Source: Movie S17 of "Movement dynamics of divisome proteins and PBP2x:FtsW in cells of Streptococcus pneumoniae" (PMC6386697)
Supplementary Movie S17 of a study of divisome proteins in Streptococcus pneumoniae (PNAS, 2019). Identified from the file number and supplement text; its full caption was not available.

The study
The authors tag cell division and peptidoglycan (cell wall) synthesis proteins in live S. pneumoniae, an ovoid bacterium, and use TIRF microscopy, which images only a thin layer near the coverslip, to characterise their behaviour during division.

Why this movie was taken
It examines FtsW, a glycosyl transferase that builds glycan chains, for comparison with the transpeptidase bPBP2x and with FtsZ. The strain (probably IU15096, ftsW-ht, unencapsulated D39 background) makes FtsW fused to HaloTag. Only a limiting amount of the fluorescent ligand JF549 (120 pM) was added, so that red spots approximate single FtsW molecules. Blue is presumably bright-field, used to mark cell outlines, as in the related movies; it looks speckled here. No green ring marker is visible in the frames supplied. No drug treatment is indicated. Single panel; one frame per second, clock 0 to 180 s. Scale bar 1 µm.

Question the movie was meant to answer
How do individual FtsW molecules behave over time in these cells: where do they appear, how long do they last, and do they stay still or change position?
---

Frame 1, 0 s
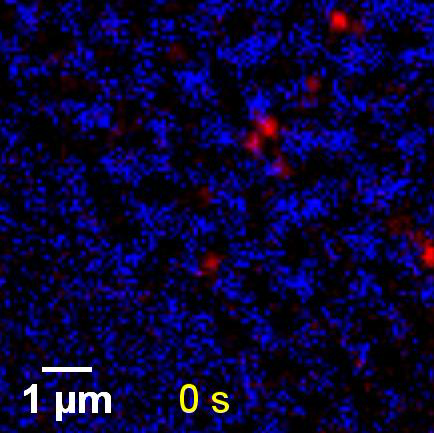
FtsW sits in the pneumococcal membrane and polymerises lipid II into glycan strands, which its transpeptidase partner bPBP2x crosslinks into the existing wall. In dividing pneumococci this pair works at the midcell septum, where FtsZ filaments treadmill and organise the division ring. The experiment asks whether single FtsW molecules stay put, diffuse or travel directionally, as expected if an active synthase moves along the septum. The original study linked such movement to wall synthesis rather than to FtsZ treadmilling, but one frame cannot test that. Because ligand is limiting, most FtsW is dark, and TIRF reveals only labelled molecules near the coverslip-facing membrane.

At the start, labelled FtsW is sparse and confined to discrete spots: an isolated bright one, another at the field's edge, several dim ones, and a group of three within about 1 µm. That group could lie in one cell, perhaps along a division site, or in touching neighbours; the speckled bright-field signal does not resolve cell outlines, so midcell placement remains unproven. Compact spots suggest that these molecules are held in place or move slowly during the exposure, since fast diffusion would smear them. Brighter spots may hold more than one labelled FtsW or lie closer to the glass.

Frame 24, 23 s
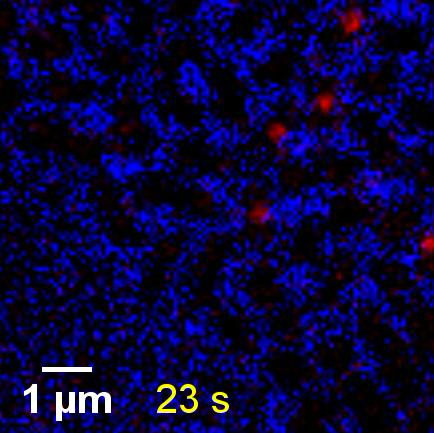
Labelled FtsW now shows three behaviours: a few molecules persist and creep, one stays put, and most appear only briefly. The upper member of the original trio keeps almost the same position until about 12 s, then shifts roughly 0.25 µm by 23 s. A neighbour seems to hop about 0.3 µm between 2 and 3 s, then stays and advances steadily, a further 0.2 µm or so by 23 s. That could be a mobile FtsW being captured by a complex, or a replacement. A faint FtsW to the left does not move, and the bright-field patches show no matching shift, so stage drift is excluded. The slow displacement, about 10–20 nm/s, would fit FtsW being pulled along the septum as it and bPBP2x add glycan strands, but neither a septal track nor active synthesis is resolved here.

The other two trio members vanish by 4 s, and new spots arrive near 15–19 s, some lasting a single sampled moment. These molecules probably diffuse, leave the TIRF layer or bleach. The bright FtsW spot near the top disappears at 12 s and returns by 15 s, so blinking or replacement makes its identity uncertain.

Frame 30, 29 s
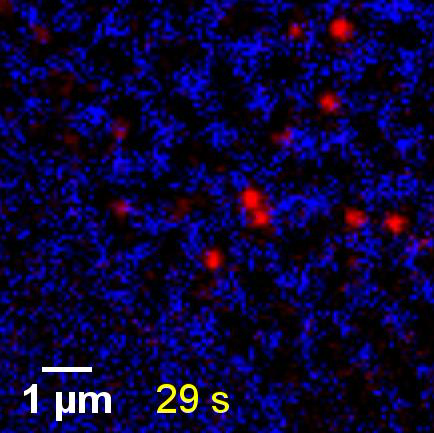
Two labelled FtsW molecules stay engaged with something slow-moving while others come and go around them. The molecule farther toward the upper right remains visible throughout 23–29 s but shifts by no more than about 0.1 µm, too little to separate slow travel from localisation error. Its neighbour creeps about 0.15 µm, roughly 25 nm/s, and dims. Such confinement argues against free diffusion and fits FtsW held in a septal synthesis complex, though no septum is resolved. The dimming could mean that it is following the curved membrane away from the TIRF layer, or simply flickering.

By contrast, the central FtsW signal brightens through 26 s, is absent at 27 s and returns nearby at 28 s; at 29 s two spots lie about 0.4 µm apart there. Other bright spots last only about a second, so these are probably mobile FtsW molecules pausing briefly, with blinking and exchange obscuring identity. The higher count at 29 s therefore need not mean lasting recruitment.

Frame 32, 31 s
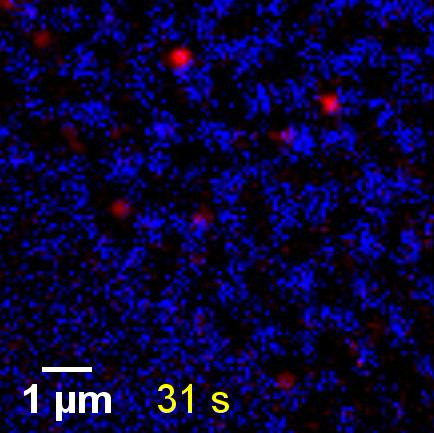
Most of the labelled FtsW seen at 29 s leaves the imaged layer within two seconds, while a few molecules stay held. The upper-right FtsW shifts by less than about 0.05 µm and stays bright, so the losses elsewhere are unlikely to reflect a general loss of focus. Its dimmer neighbour shows no clear net movement, so its earlier creep has not visibly continued. A faint FtsW farther left also keeps its place. These molecules are probably anchored in a complex, whether paused or advancing too slowly to detect over 2 s.

The central pair gives way to one bright signal between their positions at 30 s, which is gone by 31 s, and the two FtsW spots to its right are already absent at 30 s. The spot below the pair reappears about 0.3 µm away and dimmer; if it is the same molecule, that step is at least tenfold faster than the earlier creep and suggests diffusion. Bleaching, blinking and exit from the TIRF layer remain alternatives. The brief rise at 29 s was thus not lasting recruitment.

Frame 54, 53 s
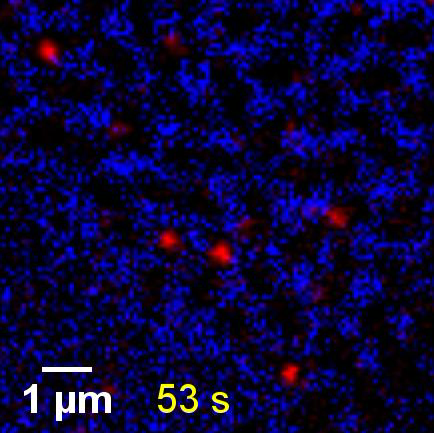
Several FtsW molecules now travel slowly and directionally, as expected if each is carried by a synthase complex adding glycan strands. Between 31 and 53 s the bright FtsW near the top and the one at upper left each advance about 0.35 µm, roughly 16 nm/s, in nearly opposite directions. That opposition rules out stage drift. Diffusion would give irregular steps, whereas these two mostly keep their heading. The first dims late while the second brightens, perhaps as they follow the curved membrane away from and toward the glass. Averaged over time, the speckled bright-field shows dark cell bodies, and both paths cross one at a steep angle to its long axis, as a septal track would; no ring marker confirms it. The speeds are near the 19.8 ± 6.9 nm/s measured for pneumococcal FtsW and below FtsZ treadmilling at about 30 nm/s (PMC12214887).

The dim left-central FtsW creeps about 0.25 µm by 50 s and then nearly fades out. A faint one above it stays put, so some FtsW is probably bound but paused. The upper-right FtsW, about 0.4 µm along a straight path since 2 s, dims by 38 s and is lost by 42 s. A new lower FtsW appears by about 40 s and creeps 0.15 µm by 53 s. Three bright FtsW spots at 35 s are gone or displaced by 38 s, probably mobile molecules.

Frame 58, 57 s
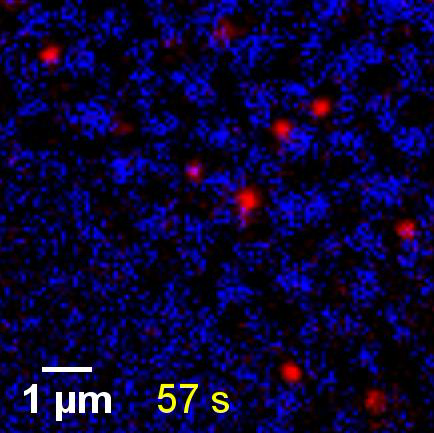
FtsW molecules in the same membrane now show a wide range of behaviour, from apparently anchored to rapidly exchanging. The lower FtsW is bright throughout 53–57 s and moves less than about 0.05 µm, so it is probably bound in a complex, paused or advancing too slowly to detect. The upper-left FtsW shifts about 0.1 µm along its earlier heading, roughly 20 nm/s. That supports continued slow travel, but the step is close to localisation error. Its former counterpart near the top has almost faded out, through bleaching or exit from the TIRF layer.

The three bright central FtsW spots are gone by 55 s. Two signals then brighten about 0.3 µm apart by 56 s; by 57 s the upper persists while the lower nearly disappears. These could be two FtsW molecules at one division site, or one moving during exposure. Several spots appear only at 57 s, consistent with mobile FtsW pausing near the glass, so lasting recruitment cannot yet be inferred.

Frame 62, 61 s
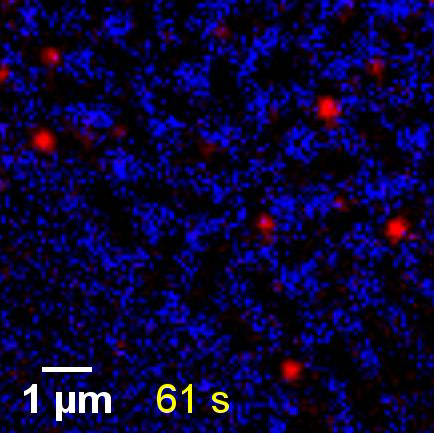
Most labelled FtsW is now mobile or only briefly engaged, while two molecules remain bound. The lower FtsW shifts no more than about 0.05 µm in these 4 s, apart from a brief elongation at 59 s that could be a passing second molecule. Its persistence strengthens the case for a bound complex, but it now lies nearly 0.1 µm from its place at 53 s, so it may be creeping rather than parked. The upper-left FtsW shifts about 0.07 µm on its earlier heading and dims; that is what its earlier 16 nm/s predicts over 4 s, so it is probably still travelling.

The upper-right central pair becomes a single bright signal by 59 s. It then dims about 0.3 µm away and is bright again at 61 s after a reversal of roughly 0.4 µm. Such back-and-forth steps fit local diffusion or exchange, not steady transport by glycan synthesis. Two FtsW signals near the top last only two or three frames. The FtsW at far right is absent at 60 s but returns nearby at 61 s, so blinking or replacement still obscures its identity.

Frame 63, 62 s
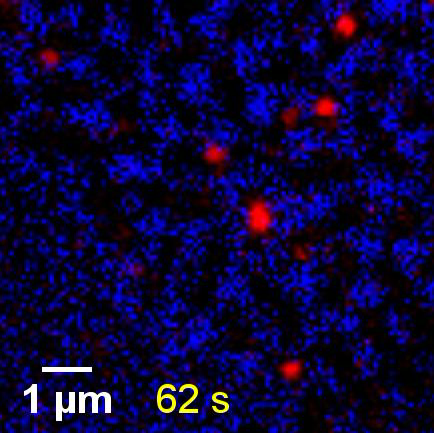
Labelled FtsW keeps exchanging at the imaged membrane, with losses and gains at different places within one second. The bright FtsW at far right and another on the left both vanish abruptly, while one appears near the top and the faint central one brightens about 0.2 µm from its previous position. All-at-once loss is what a single dye gives when it bleaches or blinks, but diffusion out of the TIRF layer would look the same. Opposite changes across the field argue against a focus shift.

The mid-field FtsW brightens and stretches into an oval, its centre shifting about 0.2 µm. That is too much for the slow travel seen earlier, so a second molecule probably arrived beside it, or one molecule moved during the exposure. By contrast, the upper-left and lower FtsW hold their places, though slightly dimmer. The bright upper-right FtsW also stays within about 0.05 µm after its recent back-and-forth, perhaps a brief pause; one second is too short to show binding.

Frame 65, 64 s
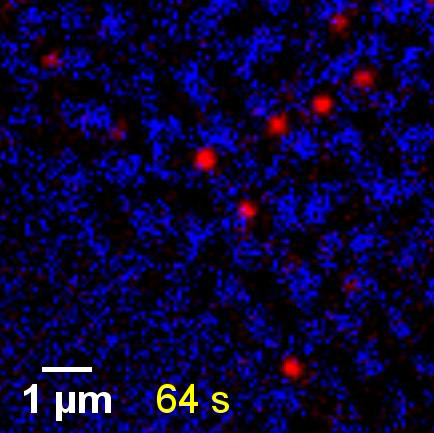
Most labelled FtsW is still exchanging or moving in short steps, while the lower molecule stays held. That one moves less than about 0.05 µm and is bright again, so its slight dimming at 62 s was flicker rather than release. The upper-left FtsW also keeps its place but fades, through bleaching fluctuations or a shift away from the glass.

The mid-field oval falls to a dim signal at 63 s, then returns as one compact spot about 0.3 µm from its 62 s position. The collapse fits loss of a briefly overlapping second FtsW, though a single mobile molecule remains possible. The central FtsW nearly vanishes at 63 s and is much brighter at 64 s, about 0.3 µm away; diffusion or replacement is likelier than transport by synthesis. A newcomer at lower right nearly disappears within a second.

At 64 s four FtsW spots form a line over 3 µm long, too long for one pneumococcal septum, so they probably belong to several cells.

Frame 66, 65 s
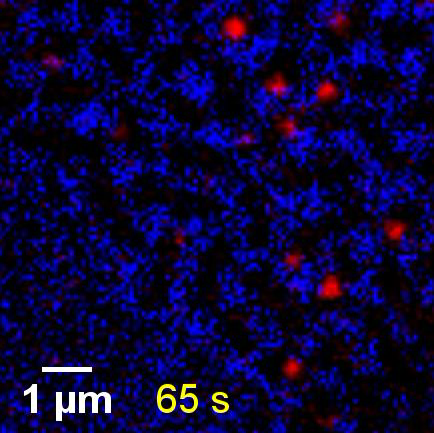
Labelled FtsW turns over across much of the imaged membrane within this second, while the lower molecule remains held, moving less than about 0.05 µm. The line of four breaks up at once: the brightest member and the one at its far end vanish, so the alignment was probably chance and not a shared track. The other two give way to signals 0.2–0.3 µm away, one dimmer. If they are the same molecules, they moved over ten times faster than the steady travel seen earlier, which favours diffusion over transport by glycan synthesis. The FtsW below the line also disappears.

Bright FtsW appears near the top, at far right and at lower right, the last about 0.4 µm from a faint signal at 64 s. Gains alongside losses argue against a focus change; these molecules probably diffused into the TIRF layer or emerged from a dark state. The upper-left FtsW dims further but shifts only about 0.05 µm, and the faint one below it stays, consistent with both remaining bound.

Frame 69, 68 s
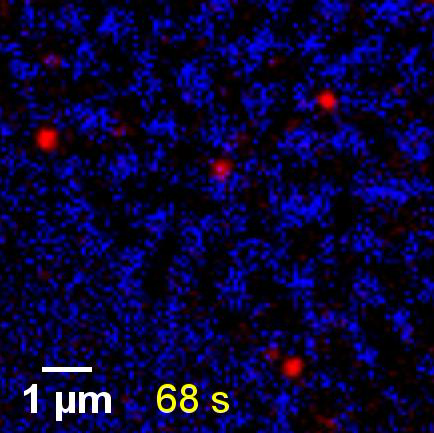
FtsW still divides into a few bound molecules and a larger mobile pool. The lower FtsW stays within about 0.05 µm in these 3 s, but it now lies about 0.15 µm from its place at 53 s, always drifting the same way at about 10 nm/s. It is better read as a slow traveller than as a parked molecule, perhaps a synthase that adds glycan slowly or pauses often. A fainter FtsW appears beside it at 66-68 s, hopping 0.3-0.6 µm around it, probably a mobile molecule in the same cell or a close neighbour. The faint left FtsW keeps its place; the upper-left traveller above it is now too dim to show further advance.

The upper-right FtsW jumps about 0.3 µm by 66 s, then partly reverses and settles within 0.1 µm, which fits diffusion followed by brief capture. The bright top, far-right and lower-right molecules vanish by 66 s; a left-central one lasts one frame, and two others appear at 68 s. Since the lower dye has survived more than 25 s under the same illumination, most one-second losses are probably FtsW diffusing away or blinking rather than bleaching.

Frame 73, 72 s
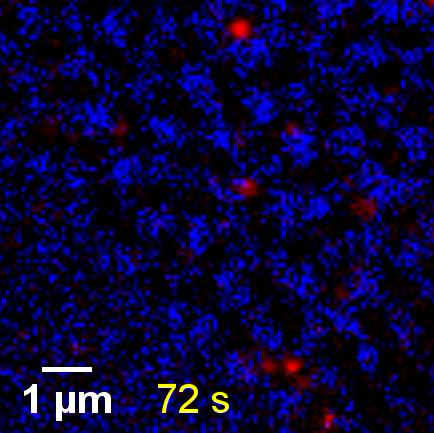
Four modes of FtsW behaviour show here: anchored, slowly travelling, fading and mobile. The faint left FtsW has not moved. The lower FtsW shifts less than about 0.05 µm in these 4 s but has crept about 0.2 µm in one direction over 19 s, roughly 10 nm/s, half the usual speed of pneumococcal FtsW (PMC12214887). Mobile FtsW keeps visiting it. The signal elongates at 71 s, and by 72 s faint neighbours lie about 0.45 and 0.35 µm away on different sides. All three could fit in one pneumococcus, perhaps sampling a site that holds a bound synthase, but a neighbouring cell is possible. A dimmer FtsW below it shows little movement for 4 s, so it is probably bound too.

The upper-left FtsW fades from 69 s and is no longer visible by 72 s. A gradual loss suits a molecule leaving the TIRF layer around the curved membrane better than single-step bleaching, though flicker could mimic it.

The bright left and central molecules are lost by 69 s, and a bright one at 70 s lasts a single frame. The upper-right FtsW shifts about 0.25 µm and dims, disappears at 70 s and returns nearby at 71 s, so blinking as well as diffusion may explain its losses.

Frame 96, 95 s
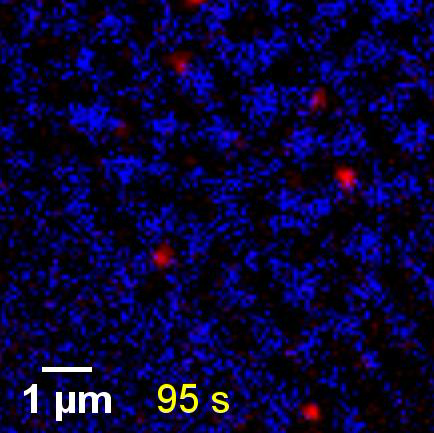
The FtsW near the lower edge of the field now gives the clearest case of directed travel. It hardly moves until about 75 s, brightens, and then advances about 0.4 µm on one heading by 95 s, roughly 20 nm/s. Its mean squared displacement grows almost with the square of time, which fits directed transport and not diffusion. It is therefore probably carried by an active synthase complex adding glycan strands. The path runs across the short dimension of a dark cell body, as septal travel would, though no ring marker is present. The slow start could be a synthase waiting before it begins to polymerise.

The lower FtsW just above it continues its slower creep, by less than 0.1 µm and on its own heading, dims to a trace by 87 s and is then lost. The two molecules thus differ in both speed and direction. Together with the faint left FtsW, which has not shifted, this excludes stage drift.

Elsewhere exchange continues: the central signal appears doubled at 80 s, as if two molecules met. The upper-right FtsW seen from 84 s shifts 0.15–0.2 µm between samples along a turning path, suggesting local diffusion or replacement instead of steady transport.

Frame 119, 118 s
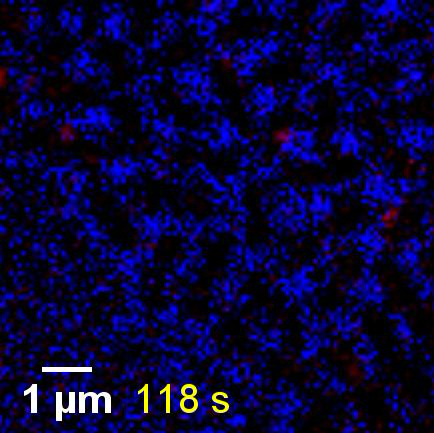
Labelled FtsW is now dominated by brief visits, as the traveller near the lower edge leaves view. It advances about 0.15 µm from 95 to 103 s, keeping its earlier speed of nearly 20 nm/s, and dims as it goes until it is lost by about 106 s. Gradual dimming during steady travel suggests that it followed the curved membrane away from the glass, though flicker before bleaching could look similar. The faint left FtsW, fixed in place since the start, is also gone.

A top FtsW moves about 0.2 µm between 99 and 103 s, and a left-central one 0.15 µm between 106 and 110 s. Both are faster than the earlier steady travel, but two samples cannot show direction or identity.

At 110 s an unusually large, bright patch and neighbouring spots appear near the top; by 114 s only one spot remains there. Such brief clustering is unlikely to be recruitment; mobile FtsW or fluorescent debris is likelier. A dim FtsW near the centre becomes visible and is present at every second from 116 s. Only dim spots remain at 118 s, possibly by chance, bleaching or focus, so this one sample does not establish lasting FtsW loss.

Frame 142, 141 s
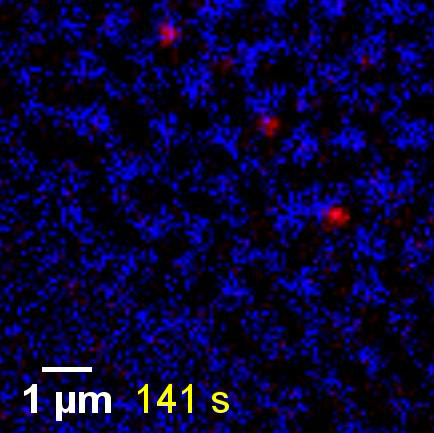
One FtsW molecule near the centre travels steadily across these 23 s, again as expected for a synthase carried along by glycan synthesis. It is the dim signal already present at 118 s. It remains visible at every second and creeps on one heading without a sustained reversal, about 0.35 µm in total or roughly 15 nm/s, close to the earlier travellers. Its path crosses the short dimension of a dark cell body along the same line, within about 0.05 µm, as the FtsW that travelled there the opposite way near the start. Two molecules using one line a minute and a half apart fits a stable septal track. The neighbouring bright-field patches do not move with it, which argues against drift, though no ring marker or active synthesis is resolved.

Bright FtsW elsewhere has returned by 122 s, so the dark moment at 118 s was not lasting loss or exhaustion of the dye. Another FtsW below the traveller holds within about 0.06 µm from 130 to 133 s and is gone by 137 s, probably a short capture. A top FtsW stays in one place from 128 to 141 s and is lit at nearly every second, going dark at 133 s. One bound molecule that blinks explains this better than repeated visits to a binding site.

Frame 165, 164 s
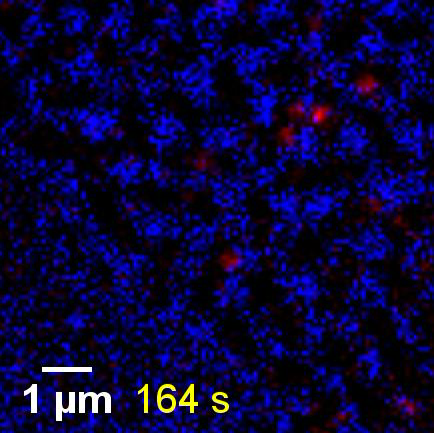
The central FtsW pauses and then travels back the way it came. It shifts by less than 0.1 µm from 141 to 149 s, then advances about 0.36 µm toward its starting side by 164 s, roughly 24 nm/s, while the bright-field patches keep their places. It stays lit at every second through the pause and the turn, and its return runs within about 0.05 µm of its outward line, as if the molecule stayed on one narrow track such as a septum. An unseen swap is therefore unlikely, though not excluded. In dividing Bacillus subtilis, the partner synthase PBP2B also reverses: about 29% of processive runs end in a change of direction, possibly because one complex holds several synthases pulling opposite ways (PMC10994842). FtsW here may have done the same, or let go of one complex and joined another.

The top FtsW stays lit within about 0.1 µm through 154 s and is gone by 156 s, so it was probably one molecule anchored for over 20 s. Elsewhere, bright FtsW at several sites lasts a single sampled moment, as expected for a mobile pool. At 164 s two more FtsW signals lie within about 0.8 µm of the traveller, but one look cannot show recruitment.

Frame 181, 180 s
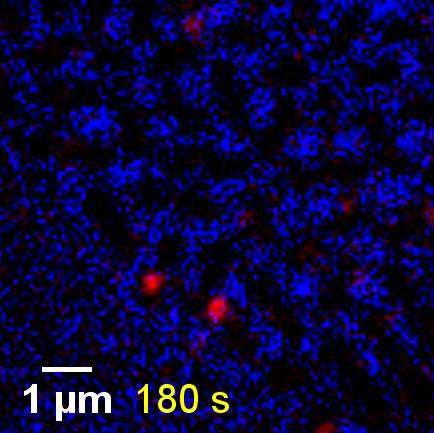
FtsW ends the movie still exchanging, but often returning to the same few places. The central traveller completes its return, stays almost still at the end of its line from 165 to 171 s, and is lost at about 172 s. A separate signal appears about 0.25 µm away at 175 s and lasts only briefly.

A spot near the top is lit at 169 s, dark at 172 and 175 s, and lit again at 177 s within about 0.1 µm. The left-central one, bright at 172 s, is faint at 175 s, unseen at 177 s and bright again at 180 s within about 0.1 µm. One bound molecule blinking, or mobile FtsW repeatedly captured in the same cell, could each explain this.

The mid-field FtsW lasts from 168 to 175 s but hops about 0.2–0.3 µm from one second to the next, back and forth within a small area, which suggests confined diffusion more than transport by glycan synthesis. It stays lit at 172 s while FtsW above it goes dark, arguing against a focus change. Bright FtsW at 180 s shows that usable dye remains.

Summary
FtsW polymerises lipid II into glycan strands in the pneumococcal membrane, and bPBP2x crosslinks them into septal wall. Sparse JF549 labelling shows FtsW shared between a mobile pool and a few long-lived bound molecules. Most FtsW appears for one or a few seconds and jumps 0.2–0.6 µm or vanishes, as at 29–31 s and 62–65 s, probably through diffusion, blinking or exit from the TIRF layer.

Eight molecules travel slowly on one heading for 24 s or more. Two start in the first seconds (about 12 and 19 nm/s), three more overlap at 31–53 s (about 16 nm/s, two of them nearly opposite), the lower one creeps at about 9 nm/s from 40 to 86 s, one near the lower edge runs at nearly 20 nm/s from 75 to 104 s, and a central one advances at about 15 nm/s from 116 to 141 s, pauses, then returns at about 24 nm/s. Their mean squared displacement grows almost with the square of time, as directed transport requires. This fits transport by wall synthesis.

Two molecules are truly anchored: a faint left one from 0 to 95 s and one near the top from 128 to 154 s. Exchange continues to 180 s, with no lasting recruitment or loss.

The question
The movie answers most of this. FtsW appears as discrete spots that fall on cell bodies, which become visible as dark shapes when the bright-field is averaged over time. Brief visits scatter over patches roughly 0.5–1 µm wide in individual cells, whereas the travellers follow narrow lines across the short dimension of a cell, as septal tracks should; without a ring marker, midcell placement is inferred. Most signals last one to a few seconds, travellers 25–55 s and one anchored molecule 95 s, although blinking, bleaching and exit from the TIRF layer make these visibility times rather than true binding times. The travelling speeds, about 9–24 nm/s, lie near the 19.8 ± 6.9 nm/s measured for pneumococcal FtsW and below FtsZ treadmilling at about 30 nm/s (PMC12214887), but without a bPBP2x or FtsZ signal or drug treatment, the movie cannot show what drives the motion.

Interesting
Anchored and travelling FtsW share the field. The faint left molecule does not move in 95 s, while another less than 2 µm below it travels about 0.4 µm from 24 to 50 s. In Bacillus subtilis the partner synthase PBP2B also has an immobile state, lasting about 48 s on average and perhaps bound to the wall (PMC10994842). I am fairly sure of the contrast, unsure of the cause. Tracking FtsW with labelled bPBP2x while limiting lipid II would test it.

The central FtsW reverses at 149 s and retraces its line within about 0.05 µm, and a different molecule had used the same line at 12–36 s. I am fairly confident of the reversal, because the signal is lit every second through the turn. It may be a complex whose synthases pull in opposite directions, as proposed for B. subtilis, or a switch between complexes; the movie cannot separate these. Two-colour FtsW labelling with a septal marker would help.

Speeds differ at least twofold between molecules: the lower FtsW creeps at about 9 nm/s while the one near the lower edge runs at nearly 20 nm/s. This could be local lipid II supply, frequent short pauses, or a path tilted away from the glass; confidence is low. Tracking in vertically held cells, where the whole septum is in view, would separate these.

